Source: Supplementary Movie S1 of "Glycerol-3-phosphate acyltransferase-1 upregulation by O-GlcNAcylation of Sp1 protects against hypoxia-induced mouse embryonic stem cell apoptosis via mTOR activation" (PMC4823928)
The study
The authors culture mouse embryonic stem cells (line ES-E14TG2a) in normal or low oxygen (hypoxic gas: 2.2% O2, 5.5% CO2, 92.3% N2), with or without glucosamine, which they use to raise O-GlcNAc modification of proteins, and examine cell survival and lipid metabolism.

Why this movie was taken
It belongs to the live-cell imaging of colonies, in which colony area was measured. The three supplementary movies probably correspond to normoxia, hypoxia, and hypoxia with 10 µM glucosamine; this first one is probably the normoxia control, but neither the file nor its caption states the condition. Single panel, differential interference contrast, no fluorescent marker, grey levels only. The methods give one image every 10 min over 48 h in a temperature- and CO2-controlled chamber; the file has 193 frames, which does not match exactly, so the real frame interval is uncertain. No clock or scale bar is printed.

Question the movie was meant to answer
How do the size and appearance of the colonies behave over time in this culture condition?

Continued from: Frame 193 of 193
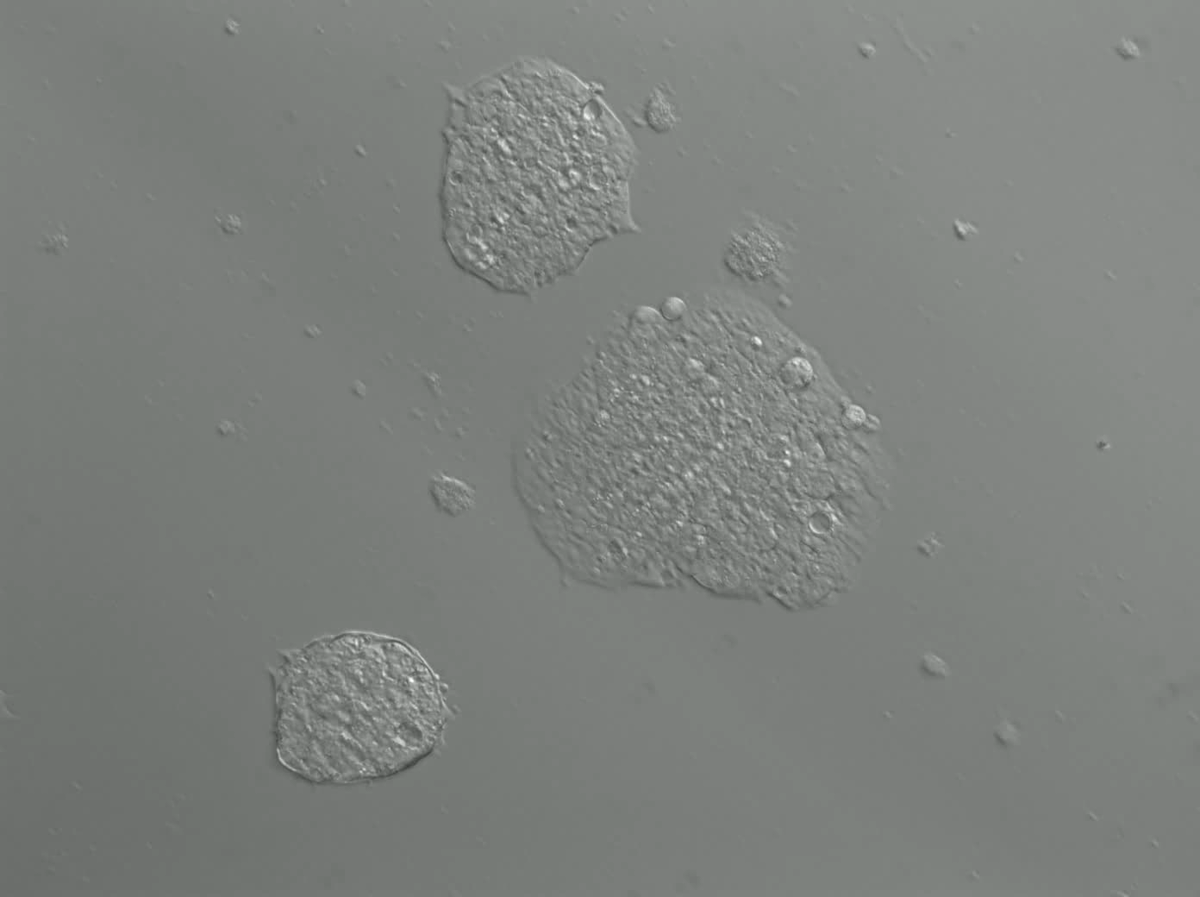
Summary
Mouse embryonic stem cells divide within cohesive colonies, while cadherin junctions and cortical tension, known from other work, oppose adhesive spreading. The 193 frames last about 32 h at 10 min intervals or 48 h if they span the stated period. One-to-two changes that fit division occur from frames 12–13 (2–3 h) onward, recur at frames 72–93 (12–23 h), and continue to the last frame; among the clearest are frames 80–81, 120–121 and 130–131. Until about frame 44 (7–11 h) the spread colony gained only about a third while all three reshaped. It then doubled its footprint by frame 92 (15–23 h), with flattening probably helping, and took about 100 frames to double again. Bright fragments, probably apoptotic, appeared at frame 115 (19–29 h) and had largely gone by frame 152. The upper colony widened most rapidly at frames 92–107, and both compact colonies grew notably at frames 138–152 (23–38 h). The spread colony's outer edge loosened around frame 180 (30–45 h) and was repaired by frame 192. At the end all three colonies were larger and intact.

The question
All three colonies grow and remain cohesive. Between frames 1 and 193 footprints rise about six- to sevenfold in the spread colony, five- to sixfold in the upper and roughly four- to four-and-a-half-fold in the lower, with some uncertainty from soft edges. Expansion is sustained without a plateau, though the spread colony slows after frame 92. It becomes a broad, shallow sheet, the upper one flattens partly, and the lower stays domed with temporary bulges. In the two companion movies, colonies also enlarge at first, but the large colonies measured slow in the second half and the margins end crowded with rounded, knobbly cells, which does not happen here. That contrast suits a normoxia control for this movie. The answer is clear for these three colonies but only partial for the culture condition: the sample is small, condition and interval are unconfirmed, and area mixes cell number with flattening.

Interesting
First, colonies sharing one dish keep different shapes, and the lower one expands proportionally more after frame 92 (about 2.4-fold) than before (about 1.6-fold). This could reflect differences in pluripotency state, adhesion or founder-cell number; the difference is clear, its cause is not. Nanog or Rex1 reporters, nuclear counts and 3D volume imaging would test this.

Second, cells round up in local groups, mostly recovering within a few frames, and at frames 120–121 two neighbours split almost together, whereas one sphere persists from about frame 155 to 169 or longer. Groups could reflect related cells dividing together or shared mechanical stress. I am moderately confident of the clustering but unsure of its cause. Histone and caspase reporters with membrane labelling would separate mitosis, blebbing and death.

Third, isolated granular bodies outside the colonies enlarge while staying in place: the one between the upper and spread colonies about fourfold in area, and a small one beside the spread colony about sixfold. Similar bodies enlarge in the companion movies, which points to something shared by the cultures. Simple dead fragments should not keep growing; accumulating debris, mineral or protein deposits, or microbial microcolonies are possible. Enlargement is clear, identity unknown. Cell-free wells, DNA and viability dyes, and microbial culture would distinguish these.

